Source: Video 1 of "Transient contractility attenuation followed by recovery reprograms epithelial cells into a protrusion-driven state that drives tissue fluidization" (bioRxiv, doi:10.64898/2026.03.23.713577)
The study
The authors treat MDCK (dog kidney epithelial) cells with blebbistatin, a myosin II inhibitor, for 16 h, wash it out, allow 4 h recovery and reseed the cells. Controls get DMSO and the same washout. They then compare cell shape, mechanics, ERK signalling and collective movement.

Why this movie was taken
It is part of the monolayer expansion assay. Cells are grown to confluence in a culture insert, which is then removed so the sheet borders free space (black, right). Top: DMSO washout (control). Bottom: blebbistatin washout. Nuclei are gray (probably the nuclear ERK biosensor, used here only to show nuclei). The overlaid colour is optical flow computed between consecutive frames: hue gives direction of motion, brightness gives speed; uncoloured means zero or undefined direction. The small colour wheel at right is the direction key. Confocal, 20x objective, one frame every 5 min; printed clock 0 to 990 min. Scale bar 100 µm.

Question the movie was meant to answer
How do the direction and speed of cell movement vary across the sheet and over time after release, and do the two conditions differ?

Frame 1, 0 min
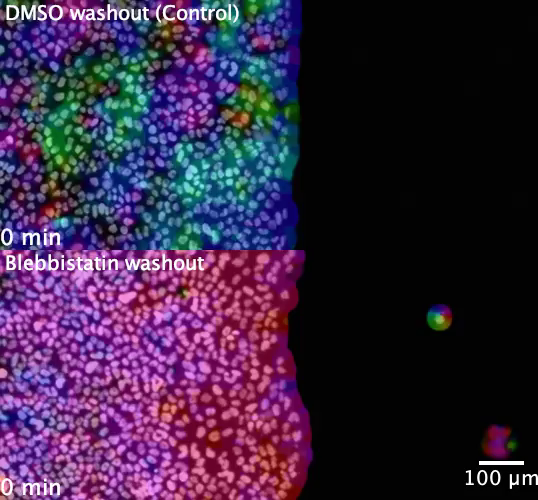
MDCK cells form a cohesive epithelial sheet, coupled through cadherin junctions and anchored to the substrate by focal adhesions. Actomyosin generates the traction that moves each cell and the tension its neighbours feel. In other MDCK work, opening free space makes border cells extend lamellipodia and pull on followers, while multiple ERK activity waves travel from leaders into the sheet (PMC8548211). Here the cells have recovered from 16 h of myosin II inhibition, so the experiment asks whether that past loss of contractility, rather than ongoing inhibition, alters how the sheet coordinates its advance.

Both sheets start confluent at a similar overall density (about 15 nuclei per 10,000 µm²), but blebbistatin-washout cells are sparser at the border (about 11, against 14 in control) and denser in the rear. Control cells move in differing local groups, as in a jostling confluent layer. Many share an inward or border-parallel bias that a slight field shift could add, so I do not read it as retreat. Blebbistatin-washout cells already share a largely outward direction, most directly near the margin and more obliquely and slowly deeper in. One small rounded body floats in the free space; the faint speck beside the scale bar shows no nucleus, so neither tests for stage drift.

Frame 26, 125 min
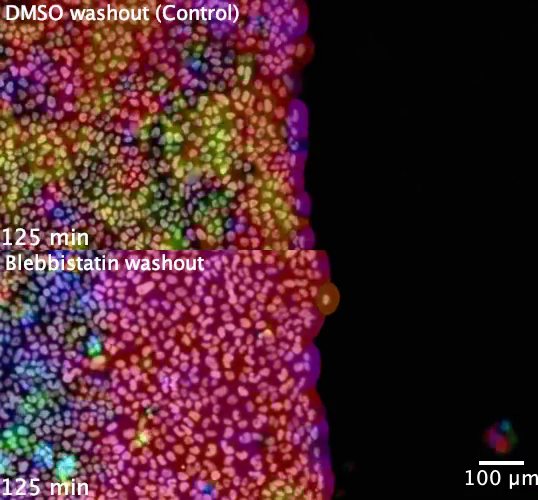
The blebbistatin-washout sheet behaves as one broad, outward-moving front, whereas control cells are only starting to align. Blebbistatin-washout cells advance the margin roughly 40–70 µm, more than twice the control gain of about 15–30 µm, and even a large nucleus some 350 µm behind it moves about 35 µm outward.

Deeper blebbistatin-washout cells lose their shared direction by about 40 min, leaving a nearly still, mixed-direction rear. The boundary of the moving zone holds about 300 µm behind the margin until roughly 70 min, then spreads rearward, recruiting about another 120 µm of tissue by 125 min. The newly recruited cells are the fastest in the sheet (0.6–0.7 µm/min, against about 0.5 nearer the margin), so they are not simply towed. Junctional pulling or an ERK relay could trigger them. The rear nuclei are also more crowded, which may delay them.

Control cells turn from mixed motion toward outward or oblique motion, beginning with the rows nearest the border, though patches stay slow or misaligned. Neither sheet has formed a multicellular finger. Only nuclei are imaged, so lamellipodia cannot be seen.

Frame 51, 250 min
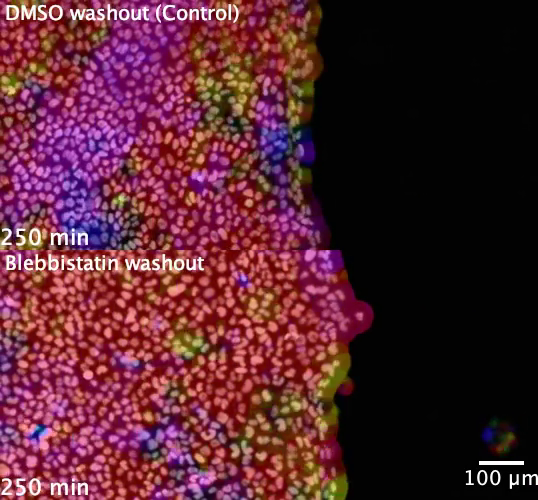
The blebbistatin-washout sheet now moves outward through almost its whole visible depth. From about 130 to 210 min the moving zone sweeps rearward by roughly 150 µm, about 2 µm/min and faster than the cells themselves, so a signal or stress must pass from cell to cell. In the companion ERK recording of these fields a high-ERK zone sweeps back at the same time, which favours an ERK relay without proving it. The sweep is a pulse: recruited cells reach 0.6–0.7 µm/min, then cells nearer the margin slow to about 0.35–0.4.

The large deep nucleus moves about 67 µm, at least as far as much of the margin (roughly 25–85 µm, least along the lower front), so followers no longer lag. A small, compact nucleus sits about 30 µm ahead of the margin; its cell outline is not imaged. After 230 min, patches near the lower front lose alignment.

Control cells align best at about 150–200 min, when nearly all move outward at about 0.3 µm/min. A faster band then starts back from near the margin, while deep cells veer into an oblique stream by 250 min. The margin gains only 10–30 µm; where it stalls, cells slide along the border, possibly restrained by an actomyosin cable.

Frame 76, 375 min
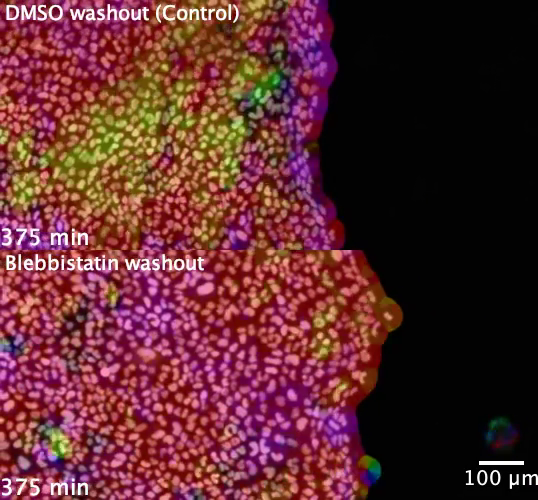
The blebbistatin-washout sheet now flows outward as one body, with followers keeping pace with the front. The large deep nucleus moves about another 62 µm, matching the foremost compact nucleus (about 64 µm, roughly 0.5 µm/min), and the margin gains about 45–70 µm, so the bulge is a wide lobe rather than a finger. Misaligned patches come and go, and most rejoin the outward flow, as expected if neighbours continually share polarity cues through junctional force or ERK signalling.

Control cells send their first clear pulse of fast motion into the sheet: a band moving outward at about 0.4 µm/min shifts rearward at roughly 2 µm/min, from about 350 to 550 µm behind the margin, while cells nearer the border slow to about 0.2. Competing directions are laid over it. From about 335 min a stream over 300 µm long spreads through the middle of the sheet, steering obliquely opposite to the margin cells, and a slow or inward-moving patch persists about 100 µm behind the border from about 270 min, resembling the swirls of dense MDCK layers. This shear probably spends motion sideways: the margin gains only about 20–35 µm, least beside this conflict. Control cells lack a shared outward direction more than the ability to move.

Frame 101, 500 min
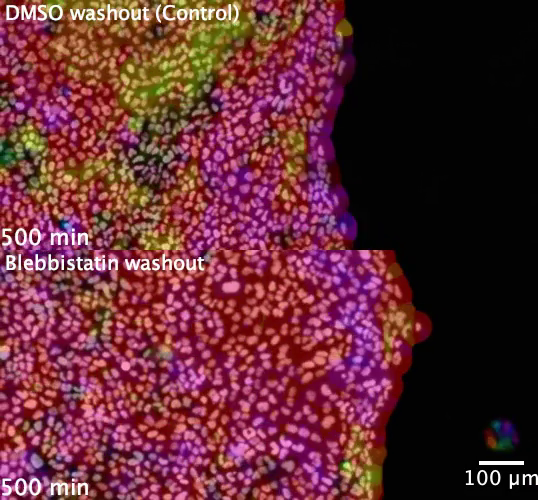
Control cells replace the conflict behind their border with a mainly outward flow. The slow patch near the margin persists until about 460 min, then mostly dissolves as outward and oblique motion spreads 200–300 µm inward. The competing stream retreats into the upper sheet. Deeper in, another band of fast outward motion (about 0.4 µm/min) travels rearward from about 460 min at roughly 3–4 µm/min and leaves slow cells behind it, including a near-still zone roughly 400 µm behind the edge at 500 min. Polarity is therefore renewed in passing pulses, rather than switched on once. The margin gains about 30–40 µm, modestly more than before, as expected if conflicting streams had limited its advance.

Blebbistatin-washout cells hold their pace: the foremost compact nucleus advances about 65 µm, the large deep nucleus about 50 µm and most of the margin about 40–70 µm. A slow rear patch near 460 min soon rejoins the flow. From about 415 min, though, cells just behind the lobe veer obliquely, by 500 min against its front cells, suggesting local shear without halting the sheet.

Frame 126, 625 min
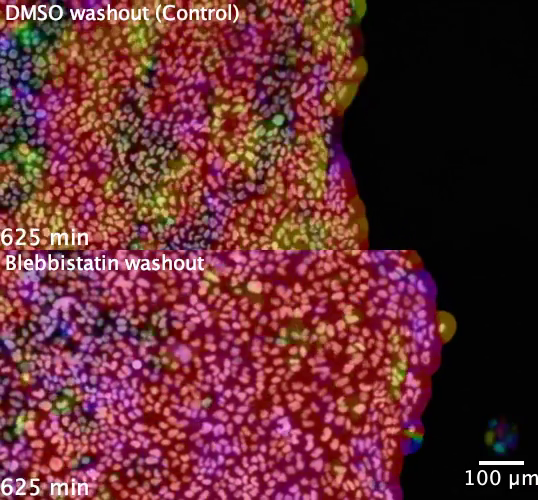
Control cells lose and then regain outward motion in their deeper rows as another pulse passes. Between 520 and 560 min these cells slow, turn obliquely or, in places, move inward. Outward motion then sweeps back into the sheet from about 560 to 625 min at about 3 µm/min, with its fastest cells reaching nearly 0.5 µm/min, and slow patches reappear behind it. The band travels far faster than the cells and against their movement, as ERK waves do in other MDCK sheets (PMC7892579). In the companion ERK recording of these fields a high-ERK band passes back with it, though junctional stress could share the work. The control margin gains only about 20–30 µm, least in its concave middle, where cells slow or slide along the border near 560 min.

Blebbistatin-washout cells sustain their flow without such pulses: the margin gains about 45–75 µm and the large deep nucleus about 58 µm. The shear behind the lobe mostly resolves, while crowded upper-rear cells slow repeatedly. More compact nuclei appear ahead of the margin lower down by 585 min, without a finger forming behind them.

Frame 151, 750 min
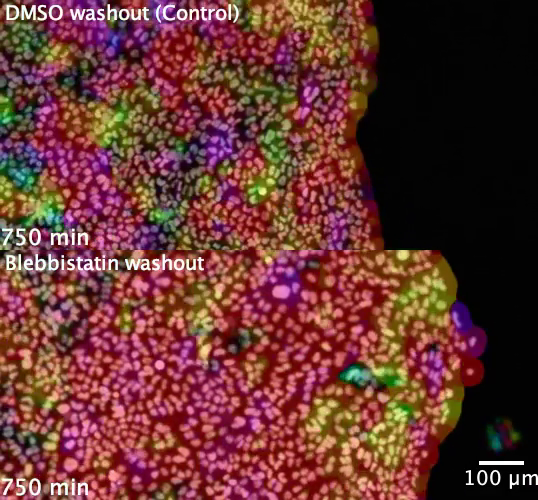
Control cells now move in alternating pulses that pass back through the sheet. The slow patches behind the previous outward band become a slow, partly inward-moving belt, clearest from 665 min. It shifts over 200 µm rearward by 750 min (about 2 µm/min) with outward-moving cells on its margin side, and then a second mixed, slow zone spreads back through mid-sheet. Cells themselves move far more slowly, so polarity or stress is being relayed; backward-travelling velocity waves with a period near 2 h are known in other MDCK layers (PMC5990758), close to the spacing of the pulses here. Most cells only slow, and few truly reverse, but each trough costs progress and the margin gains only about 25–40 µm.

Blebbistatin-washout cells keep a sustained outward flow: the margin gains 50–80 µm, the large deep nucleus about 55 µm, and the slow upper-rear cells mostly rejoin by 730 min. Coordination loosens behind the lobe, however, where cells turn oblique and, from about 690 min, a small patch moves partly inward. This could be a local swirl or recoil. A few compact nuclei sit ahead of the lobe, still without a long finger.

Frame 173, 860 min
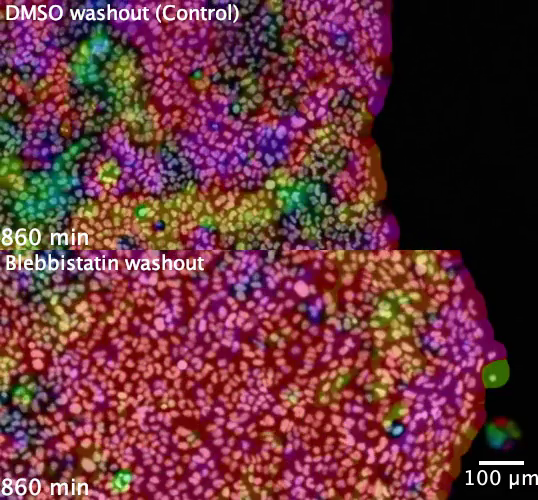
Control cells keep relaying pulses rearward, but the pulses do not unite them. In the upper sheet, a slow, partly inward-moving belt shifts roughly 200 µm deeper from about 770 to 860 min (2–3 µm/min), followed by outward-oblique cells, matching the earlier pulses. By 840–860 min a stream over 400 µm long forms lower down, heading obliquely against the cells above it, while an inward-moving rear domain enlarges. The competing streams of 375 min have thus recurred. The margin gains only about 30–40 µm, though its concave middle no longer lags.

Blebbistatin-washout cells still flow outward together: the margin gains about 30–65 µm and the large deep nucleus about 50 µm, slightly slower than before. The inward-moving patch behind the lobe largely disperses by 785–805 min, so it was a transient swirl or recoil, although oblique shear persists there. A compact nucleus ahead of the front repeatedly switches heading after 785 min, perhaps in a loosely attached cell, while the wide front behind it keeps advancing. That argues against one leader steering the sheet.

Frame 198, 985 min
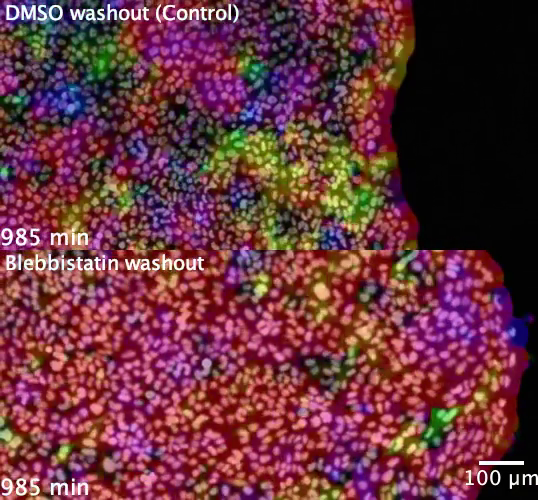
Control cells keep drifting outward, but their pulses are weaker and their streams smaller. The lower oblique stream spreads upward until about 920 min, while the inward-moving rear domain dissolves. Bands of slightly faster outward motion (about 0.3 µm/min) still travel rearward at about 3 µm/min, one across mid-sheet up to 920 min and another starting nearer the margin from 940 min. Neighbouring patches differ from one frame to the next, yet over 25 min almost no region moves inward; the field at 985 min happens to be slow and patchy. The margin gains about 30–50 µm.

Blebbistatin-washout cells keep flowing outward, the margin gaining about 60–80 µm, rather more along its lower end, which begins to flatten the lobe. The large deep nucleus slows to about 45 µm, so followers there no longer fully match the front. Opposing oblique streams behind the lobe create a slow, partly inward-moving seam near 920–945 min, only partly resolved by 985, and a smaller patch misaligns lower down. Outward coordination thus persists about 16 h into the expansion in the sheet with past myosin inhibition, although one field cannot show that the inhibition caused it.

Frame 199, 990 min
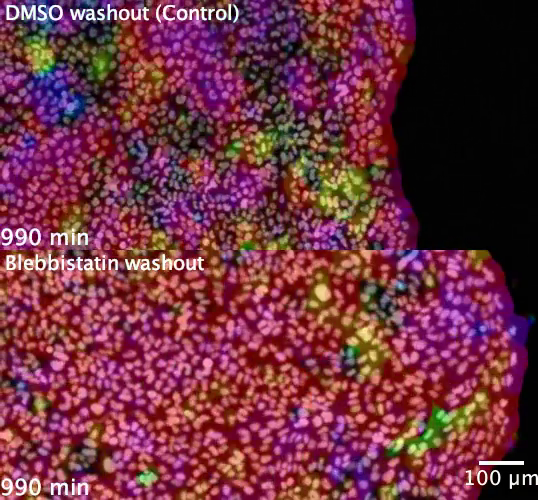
Neither sheet reorganises in these last five minutes: cells moving at 0.2–0.5 µm/min shift only 1–3 µm, so I read changes in single patches as fluctuation rather than new events. Control cells still show slow and inward-moving groups in the deeper rows. Part of the mid-sheet oblique stream fades as neighbouring groups turn outward-oblique, and almost the whole margin heads outward. Border cells are therefore still advancing without entraining all their followers.

Blebbistatin-washout cells keep a mainly outward flow across the visible depth. The misaligned patch behind the lower front now reads as a narrow oblique band about 200 µm long, probably local shear between groups that the surrounding flow tolerates.

Control cells are now more crowded (about 15–17 nuclei per 10,000 µm², against about 11–13). The sheets began at a similar overall density, so much of this gap reflects faster spreading after blebbistatin washout, and it may in turn help to sustain the difference.

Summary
MDCK cells advance as a junction-coupled sheet. Each cell generates traction through actomyosin and adhesions, and neighbours probably share polarity cues through junctional stress or ERK relay. Both sheets start confluent at similar overall density. Blebbistatin-washout cells move mostly outward from the first frame, but the rear is nearly still by about 40 min. From about 70 to 250 min one pulse of fast outward motion sweeps rearward at about 2 µm/min and recruits it. The sheet then flows outward through nearly its whole visible depth, with local shear and brief misaligned patches. Its margin gains roughly 400–530 µm, and a large nucleus initially about 350 µm behind it gains about 420 µm, so followers nearly keep pace.

Control cells begin as differing local groups and align best at about 150–200 min. Then repeated bands of faster outward motion, separated by slow or locally reversed motion, travel rearward, weakening after about 750 min. Competing oblique streams overlie them (mainly 250–460 and 840–920 min). The margin gains only about 205–270 µm. Neither sheet forms a long multicellular finger.

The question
Partly answered. The conditions clearly differ in this pair of fields. Blebbistatin-washout cells hold a mainly outward direction deep into the sheet (250, 625, 860 and 990 min). From 300 min they average about 0.45 µm/min outward within 600 µm of the margin, with little pulsing, and their front averages about 0.4–0.5 µm/min. Control cells there average about 0.25 µm/min and vary about twice as much over time, relative to their mean; their front averages 0.2–0.3 µm/min. Most control cells still move outward, so slower, pulsed and more oblique motion, rather than lasting reversal, separates the sheets. One field per condition cannot establish the cause. At 0 min the blebbistatin-washout border was already somewhat sparser. The later density gap largely follows its faster spreading.

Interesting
1. Control cells relay pulses rearward at 2–4 µm/min, about tenfold faster than their margin advances and about every 2 h. Backward velocity waves of similar period occur in other MDCK layers (PMC5990758). In the companion ERK recording of these fields, high ERK coincides with fast outward motion, so an ERK relay is likely; whether it drives the motion is unproven. Sure of the pulses, moderately sure of ERK's part. Test: MEK inhibition or α-catenin depletion, with traction maps.

2. Blebbistatin-washout cells launch one early pulse in which newly recruited rear cells (0.6–0.7 µm/min) outrun the margin (about 0.4–0.5). They are not simply towed; release from rear crowding or an ERK surge could speed them. Sure of the speeds, unsure of the cause. Test: density-matched sheets, MEK inhibition before release.

3. A few blebbistatin-washout nuclei are very large, although typical nuclear size starts similar in the two sheets. Myosin inhibition can block cytokinesis, so a minority may be polyploid; spreading also flattens nuclei. Unsure. Test: DNA content and binucleation counts. Compact nuclei also ride about 30 µm ahead of the front (250, 625 and 860 min), but cell outlines are not imaged and no finger follows them, so I do not call them leaders. Test: image membranes and ablate those cells.

